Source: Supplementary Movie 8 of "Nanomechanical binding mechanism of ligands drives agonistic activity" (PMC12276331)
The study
The authors compare human CD40 ligand (hCD40L, a trimeric protein) with several subclasses of an anti-CD40 antibody, asking how each binds the immune receptor CD40 at the single-molecule level. They use force spectroscopy on living cells and high-speed atomic force microscopy (HS-AFM) of purified proteins.

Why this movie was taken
It shows hCD40L alone, for comparison with later movies in which CD40 is added. There are no cells. Soluble recombinant hCD40L with a His6 tag (10 nM solution) was adsorbed onto nickel-treated mica and scanned in HEPES buffer at pH 7.4. Nothing is fluorescent: the colour shows surface height measured by the scanning tip, by usual AFM convention brighter meaning higher; no height scale is printed. Thin horizontal streaks can arise from line-by-line scanning. Single panel, 91 frames, about 0.39 s apart judging by the printed clock, which runs from 0.000 to 35.010 s. Scale bar 10 nm.

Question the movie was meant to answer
What does hCD40L look like on its own, and what, if anything, changes in its shape or position over time?

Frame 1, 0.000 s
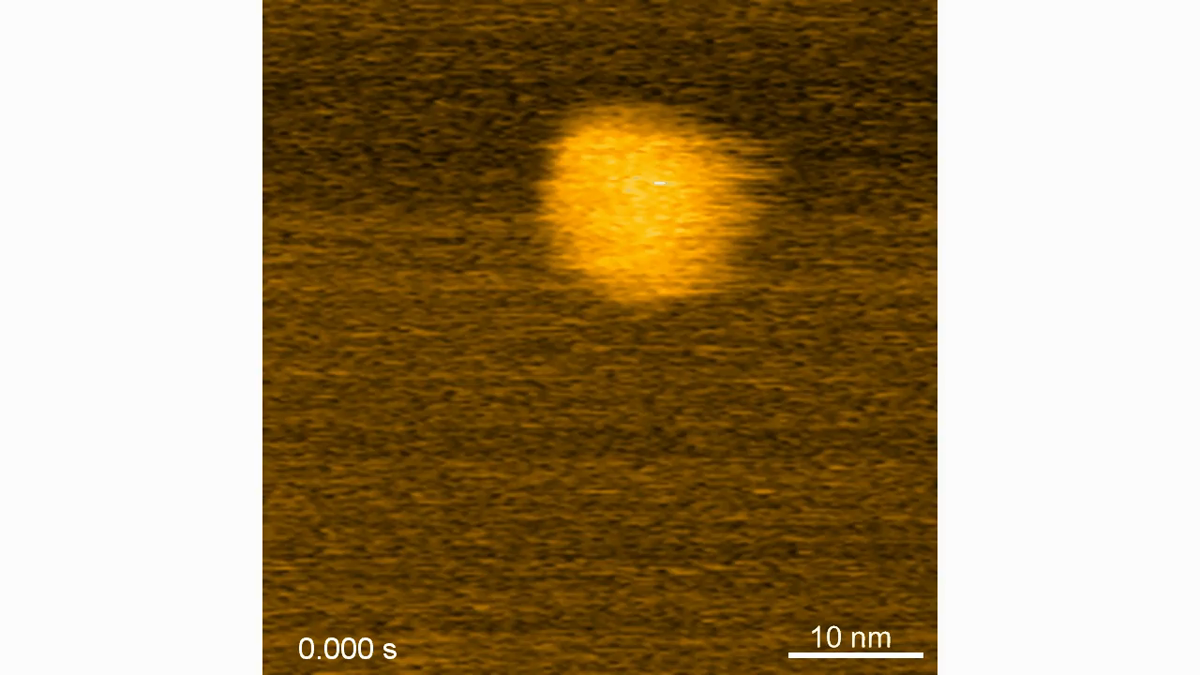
CD40 ligand is a TNF-family protein that activated T cells display so they can switch on B cells, dendritic cells and macrophages. Three identical subunits pack around a threefold axis, and in known structures CD40 docks in the grooves between neighbouring subunits, so one ligand can gather up to three receptors and start signalling through their clustered tails. Here the soluble ligand stands alone, its His6 tags presumably holding it to nickel-treated mica. The movie asks whether it keeps one compact shape and one place without receptor, the baseline for recognising CD40 when it is added later.

At the start, a single isolated hCD40L particle sits on otherwise bare mica as a compact, rounded, slightly angular dome about 15-16 nm across, highest near its middle. Crystal structures put the trimer's core at only about 6 nm wide, so the tip's finite width probably accounts for much of the excess, though tags, linkers or wobble on the surface could add to it. The size and single outline fit one intact trimer, but the three subunits are not resolved, so the frame alone cannot count them or exclude a small aggregate. Its ragged flank could reflect slight motion during scanning or tip tracking; one frame cannot say which.

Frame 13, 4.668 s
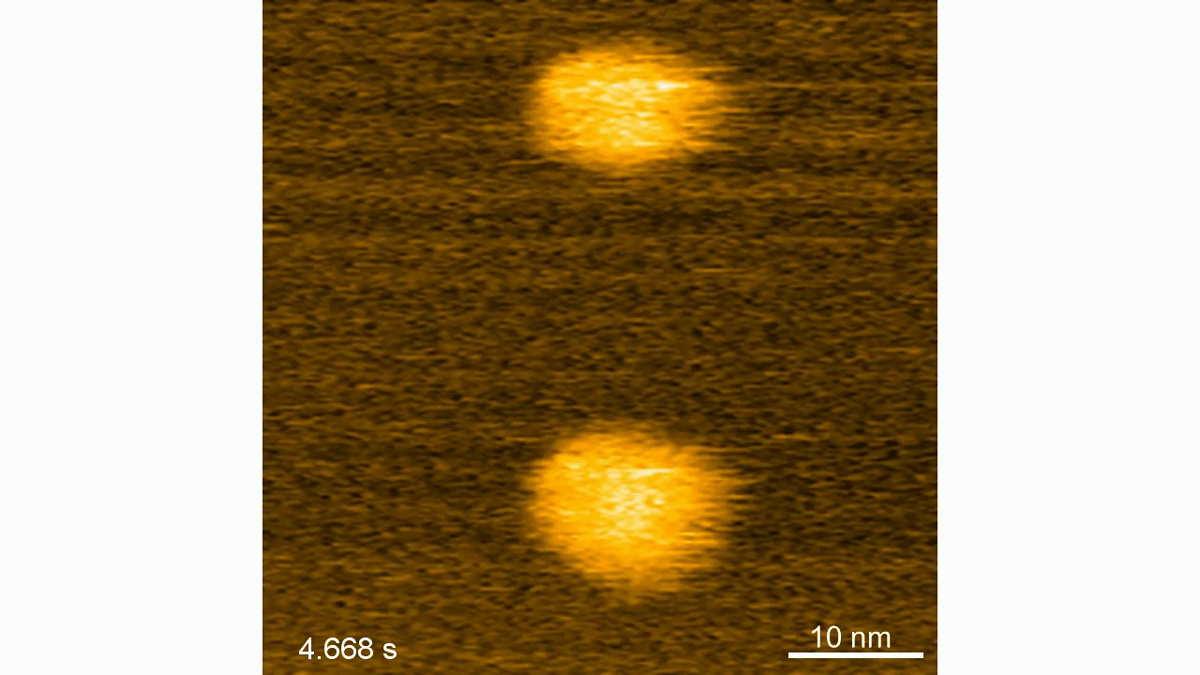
HCD40L stays compact through these 4.7 s: the molecule remains a single rounded dome about 14-16 nm along the fast scan lines, with no lobe separating and no lasting change of form. Its apparent position ranges over more than 20 nm, but almost entirely along the slow scan axis, hardly at all sideways. A protein sliding freely on mica should wander in both directions, so much of this motion probably belongs to the stage or scan rather than to a loosely held ligand, though real sliding cannot be excluded.

The two domes at 4.668 s, about 30 nm apart, are either two anchored trimers or one trimer scanned twice. A second trimer resting just beyond the border explains the sequence without a landing: its edge shows at 0.778 s, when the ligand's image is squeezed to about half its length along the slow axis, is gone once that squeeze relaxes, and returns from 4.279 s after the ligand has drifted farther from that border. Their close alignment and equal height keep a repeat image possible. The briefly flattened dome at 0.778 s similarly suggests relative motion during the scan, not a collapsing or dissociating trimer.

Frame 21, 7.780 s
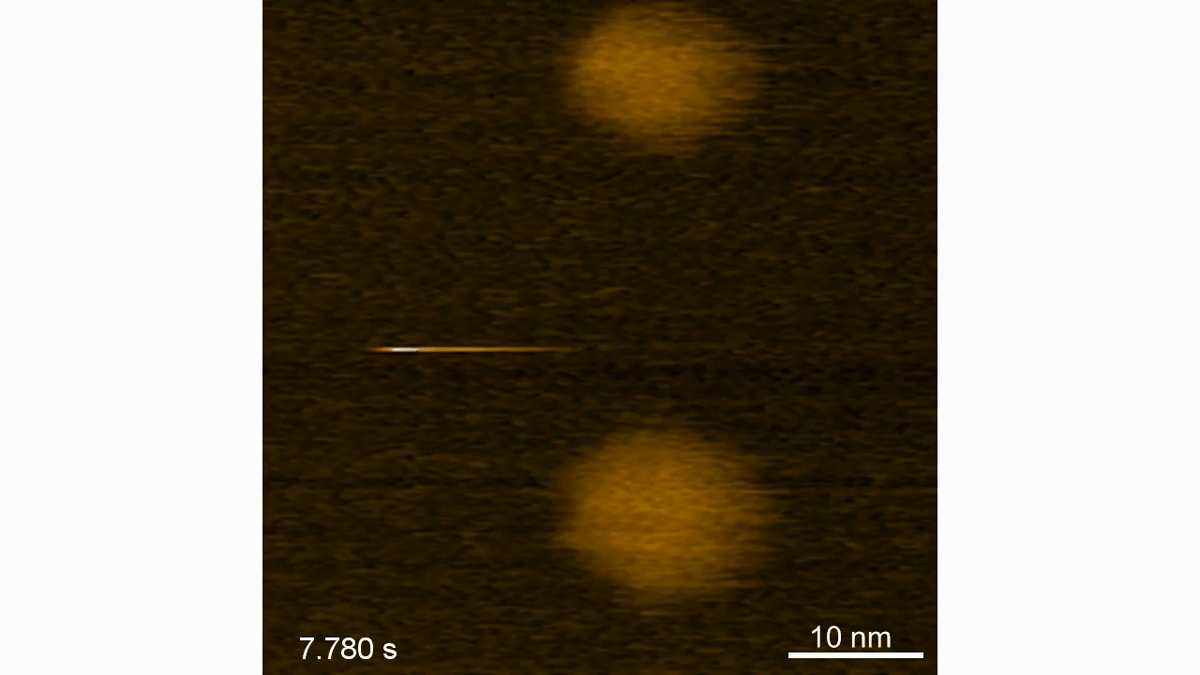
HCD40L keeps its compact, single-domed form over these 3.1 s: neither dome splits, flattens for good or sheds a piece. The subunits therefore probably stay packed together, although they are still unresolved. The fainter domes at 7.780 s are unlikely to mean a lower or unfolding protein, because mica and both domes darken together while one extreme scan line apparently resets the height scale. That single-line spike is more likely a tip disturbance, or something touched in passing, than a ligand landing.

The second dome now persists across the interval at the same height as the first, within about 10% wherever enough of it is in view, as expected of two like-seated trimers. Even so, the two remain aligned and similar in outline, and drift sideways together by only about 2-3 nm, while their separation along the slow scan axis varies from about 28 to 40 nm or more. Repeated scanning of one ligand remains possible, as do two anchored ligands imaged with a distorted slow scan. Either way, shared drift points to stage or scan motion more than independent sliding on mica.

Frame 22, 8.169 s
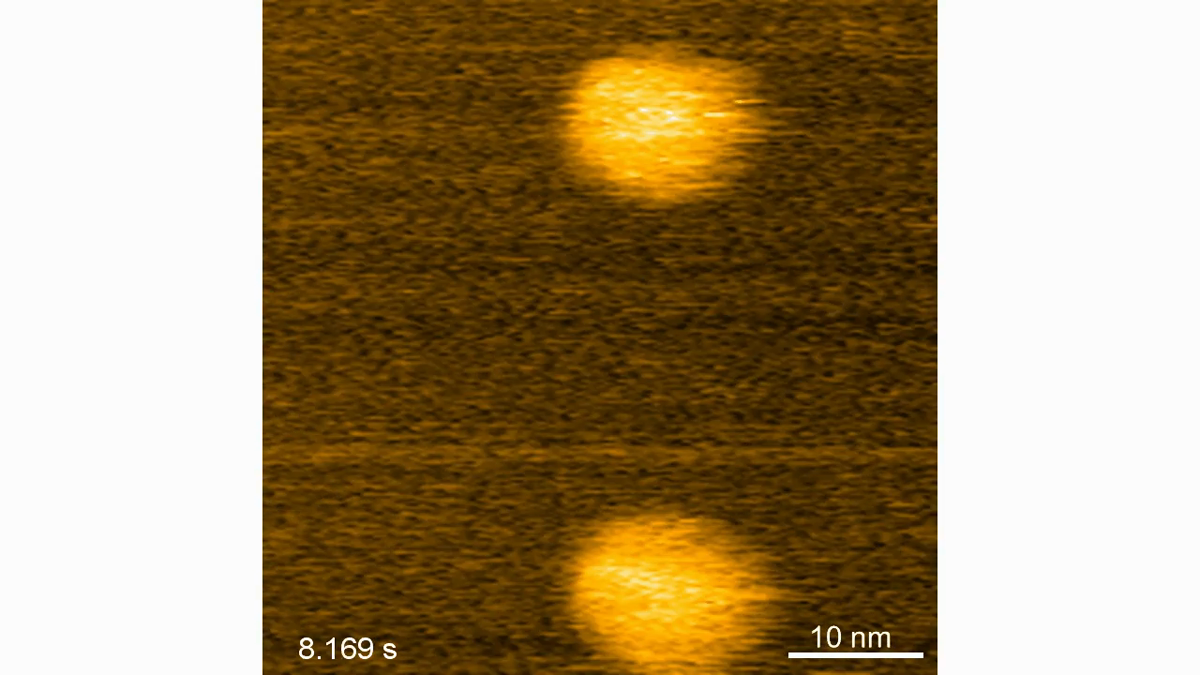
HCD40L comes through this 0.39 s step with its compact form intact. Both domes keep a single rounded outline about 14-15 nm wide along the fast scan lines, and neither sheds a lobe, so the trimer shows no sign of opening or dissociating. Mica and domes brighten together once the spike has gone, which supports the earlier reading that the dimming was a reset height scale and not a lower protein. The spike leaves nothing on the mica, so no ligand stayed bound there; a tip disturbance or a fleeting contact remains possible.

The two domes shift the same way along the slow scan axis, by roughly 3-4 and 6 nm, with almost no sideways movement. Ligands diffusing independently would be unlikely to move like this, so stage or scan drift that varies within the frame is the likelier cause. It still does not settle whether these are two anchored trimers or one imaged twice.

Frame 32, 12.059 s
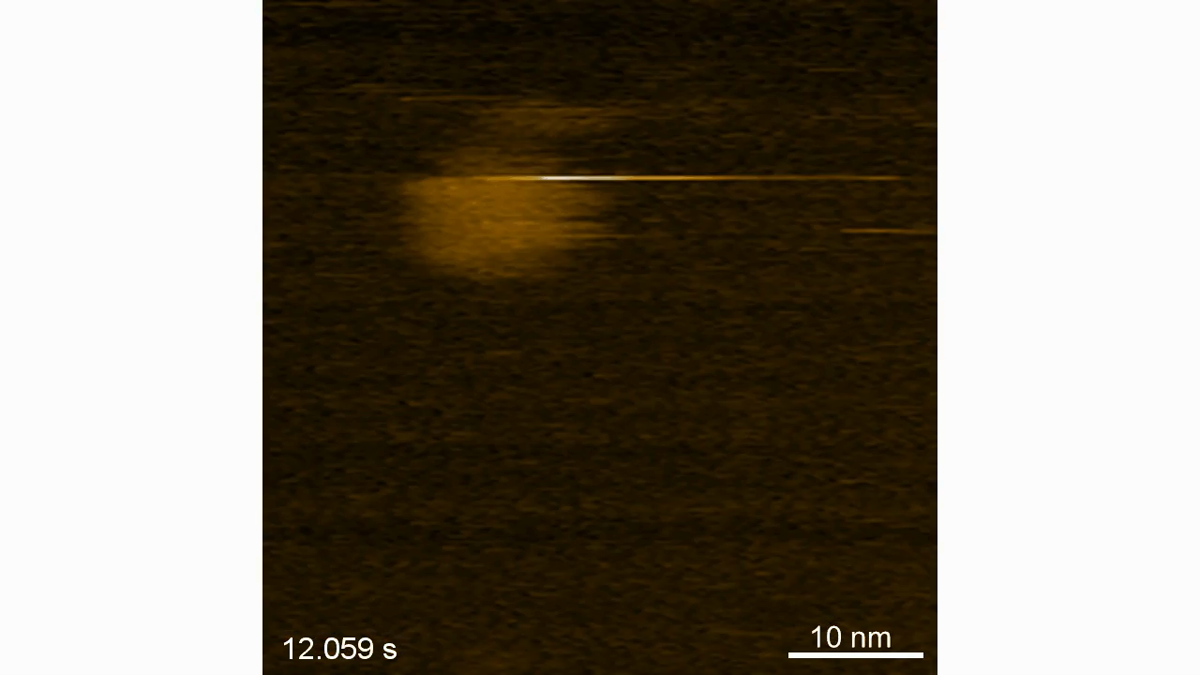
HCD40L keeps its compact dome, about 14-15 nm wide, in every clean view up to 11.670 s, and the two domes stay equally high, so the trimers probably stay assembled. What changes is position: between 10.114 and 10.892 s both domes shift sideways together by about 10-11 nm, after barely moving that way before. Two independently sliding ligands would hardly match like this, so a stage or scan offset is likely.

At 12.059 s only one dome remains, lying where the neighbour had been, its far side broken into a faint fragment offset by about 3-4 nm beside an extreme scan line. The disrupted lines suggest the tip lost tracking or knocked the ligand mid-scan. In other work, high-speed AFM tips have pulled even tightly bound proteins off their sites (PMC7496922), so partial detachment is possible; one frame cannot establish dissociation. The other dome may simply lie outside the view, given its variable separation, so its absence does not show unbinding. The general dimming again fits a reset height scale, as at 8.947 s, which had cleared by 9.336 s.

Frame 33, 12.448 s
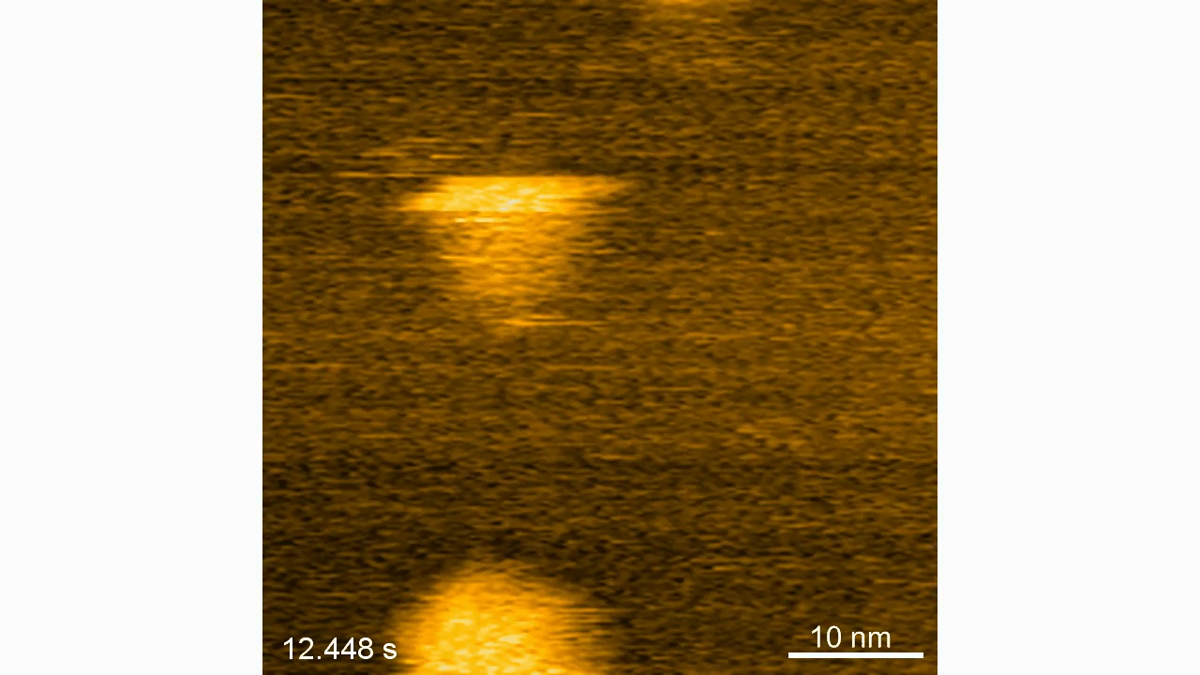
One hCD40L is plainly still on the mica after the disturbance: a smooth, rounded dome about 16 nm wide reappears at the edge of the view, supporting the idea that it had only drifted out of sight. The background recovers too, as expected once the spike stops setting the height scale.

The neighbour is not intact. It begins abruptly at full width and full height, then within about 3 nm of scan steps down to little more than half that height and tapers over the remainder. The straight start along a scan line is not a protein edge, so the tip probably lost and regained tracking there, almost on the line of the previous spike. The step down could share that cause. It could also mean that the ligand itself dropped, tipped over or lost material under the tip mid-scan, and one frame cannot separate these. A faint patch at the far border, about 13 nm sideways, could be a partial image from before such a shift, a displaced piece or another ligand.

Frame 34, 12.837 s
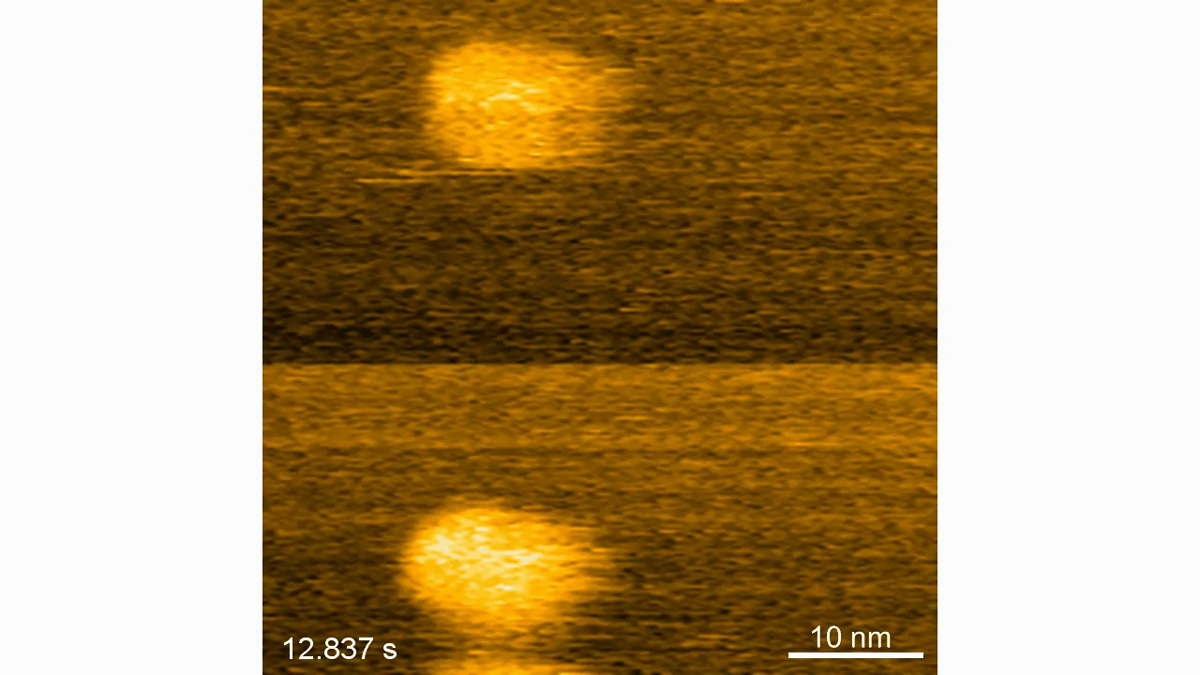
One of the two hCD40L particles comes out of the disturbance changed: two rounded domes about 14-15 nm wide are back, but the neighbour is now only about two-thirds as high as the main ligand, whereas they were equal through 11.670 s. The main ligand still stands as far above the mica noise as before, so the neighbour has dropped and the main one has not risen. Its outline has healed within 0.39 s, but that no longer shows an intact trimer. It may have been tipped or pressed into another seating, partly unfolded, or lost a subunit, probably by the tip; height alone cannot choose. One ligand scanned twice should not show two heights, so two separate particles are now likelier.

Both domes span only about 9-10 nm along the slow axis, so the scan is probably distorted or cut short. The neighbour ends abruptly near the line where it began before, and apparent mica height steps across the whole field, so instrumental trouble continues and could still contribute to the lower reading. A third, partial feature emerges just beyond the main dome, aligned with it; it could be a repeat image or something passing. The faint offset patch has gone, giving no evidence of a stably bound piece there.

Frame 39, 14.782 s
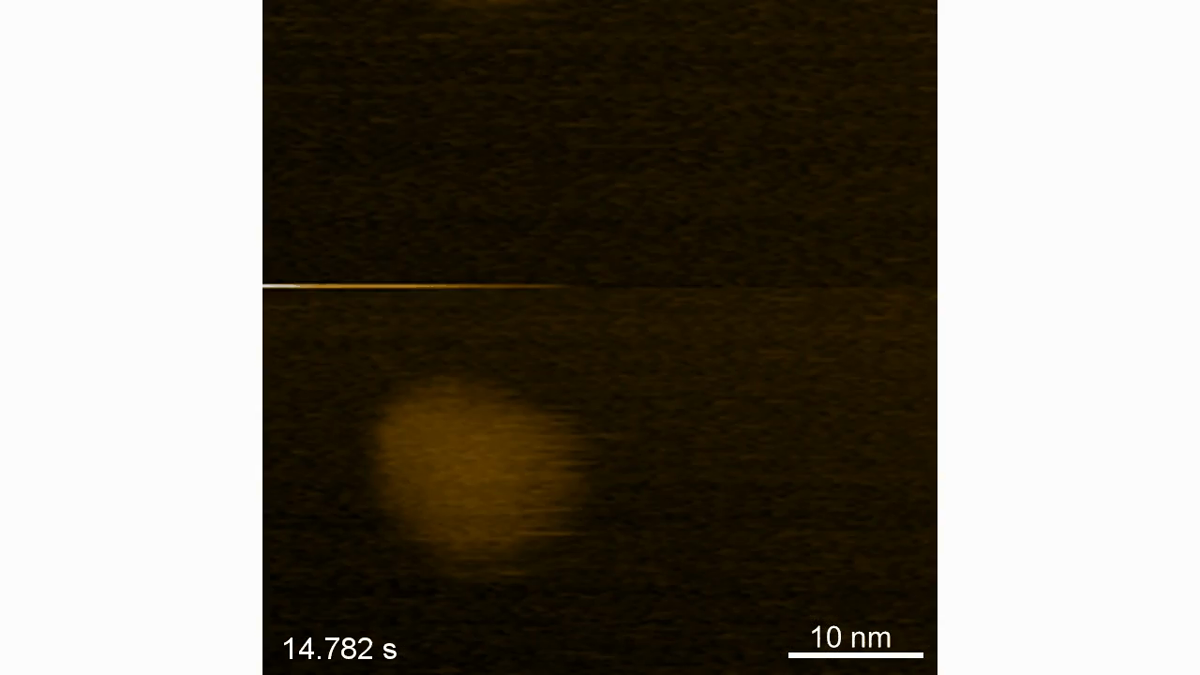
HCD40L's main particle shows no lasting change in form over these 1.9 s, while its neighbour stays at about 70% of the main one's height in every frame where both can be compared, to 14.393 s. The drop is therefore not a one-frame tracking error. Domes in this part of the scan were equally high before the disturbance, so scan position alone does not explain it. The neighbour looks no narrower, so a settled, tilted or partly lost protein all remain possible.

Along the slow axis the extent swings from about 9-11 nm at 14.004 s to more than 17 nm for one dome at 14.393 s, then back to about 14-15 nm. Both domes shorten and lengthen together, and their spacing also varies, from about 27 nm to probably 40 nm. A flexing trimer would not alter the gap to its neighbour, so slow-axis distortion is the likelier cause.

The pair drifts sideways together by only about 2 nm, and the neighbour's edge is still just in view, so it has not unbound. The dimming again accompanies a single-line spike. The third feature is gone, with bare mica in its place, so it was not a stably bound ligand.

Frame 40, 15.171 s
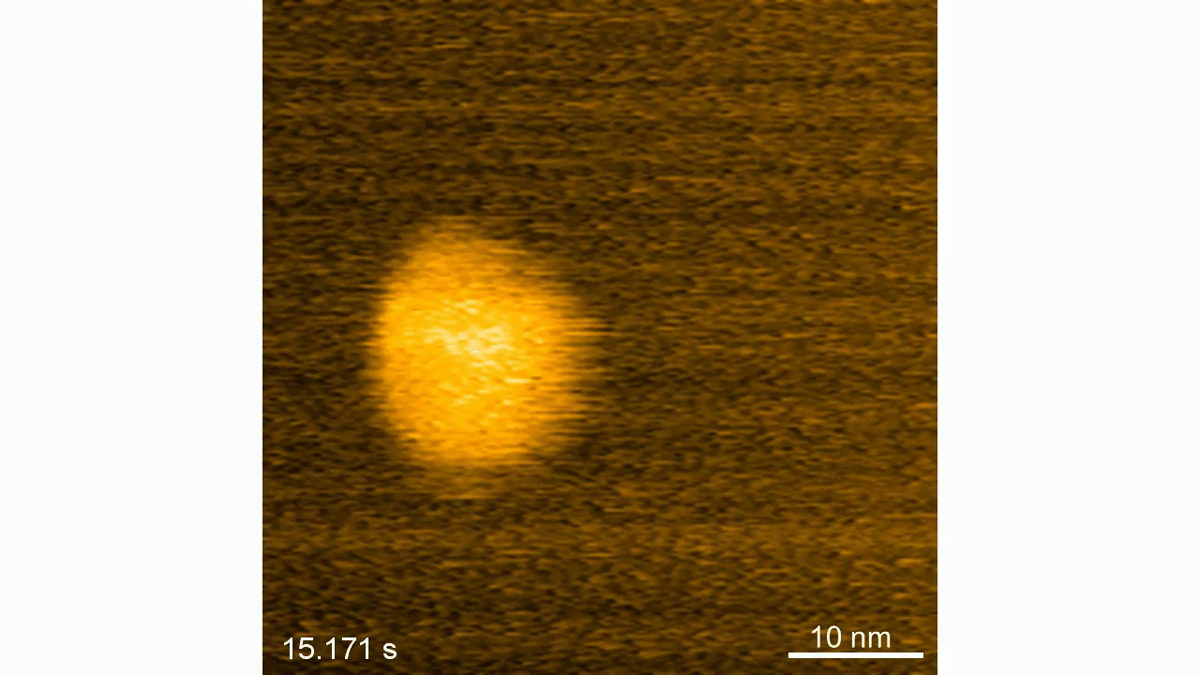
HCD40L keeps its single compact dome through this 0.39 s step, with no lobe splitting off and no subunit resolved. Its width along the fast scan lines holds at about 15-16 nm, while its slow-axis extent grows from about 15 to 18 nm, or about 21 nm with a faint tapering rim. A trimer loosening or extending along just that axis is possible, but the same one-sided stretch has come and gone before, so scan distortion is likelier. The apparent gain in height is again the recovery of mica and protein together after the spike.

If this is the same dome, it has moved about 9 nm along the slow axis and almost none sideways, which again favours stage or scan drift over free sliding. That shift would carry its partner out of view, so one dome is not evidence of unbinding. The ragged flank, first noted at the start, lies on the same side in both frames, suggesting imperfect tip tracking there more than random molecular wobble.

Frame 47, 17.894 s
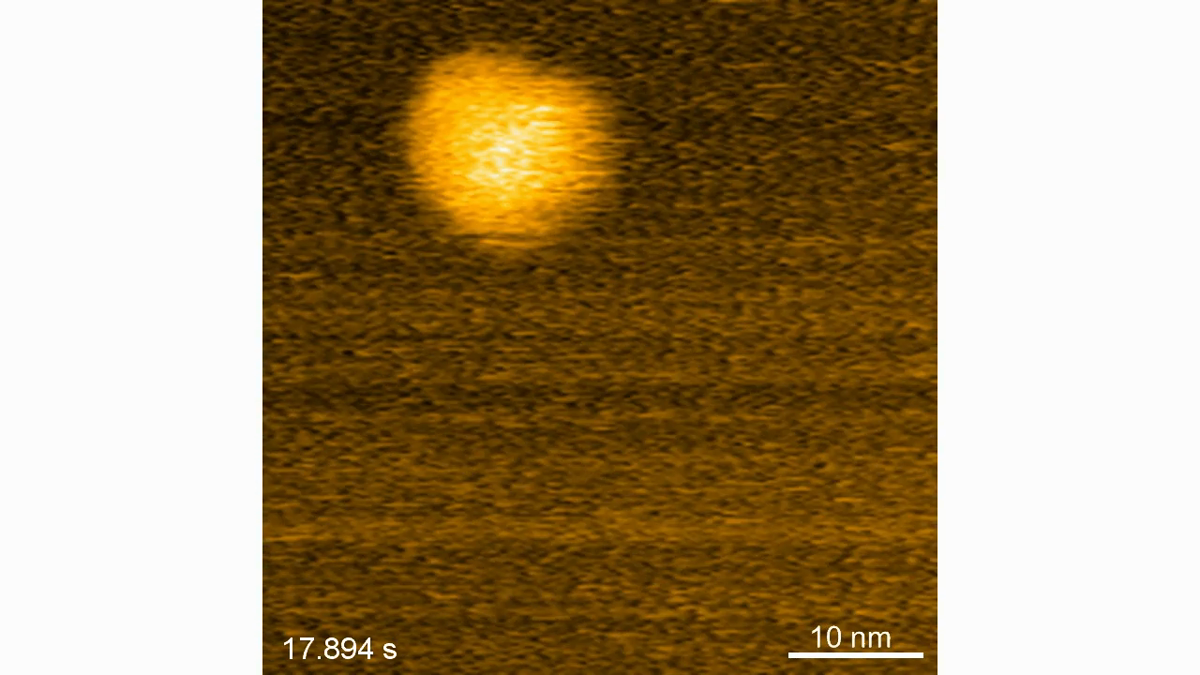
HCD40L keeps its compact single-domed form over these 2.7 s, so the trimer probably stays assembled. Its width along the fast scan lines holds at 15-16 nm, while its slow-axis extent swings from about 18 down to 13, up to 17 and back to 15 nm, favouring scan distortion over flexing. The rounded outline often tapers toward the ragged flank. A threefold protein could look faintly triangular, but so could a tip-shaped image, and no subunits are resolved.

The ligand ends about 15 nm away along the slow axis, moving in reversing steps, including a sideways jump of about 4-5 nm between 17.116 and 17.505 s. With no second dome for comparison, real sliding on mica is harder to exclude here.

The ligand has moved toward the side on which its partner lay. At the previous spacing that carries the partner well beyond the border, so the bare mica on the open side is what two anchored particles predict, and the missing dome is no evidence of unbinding or of a repeat image.

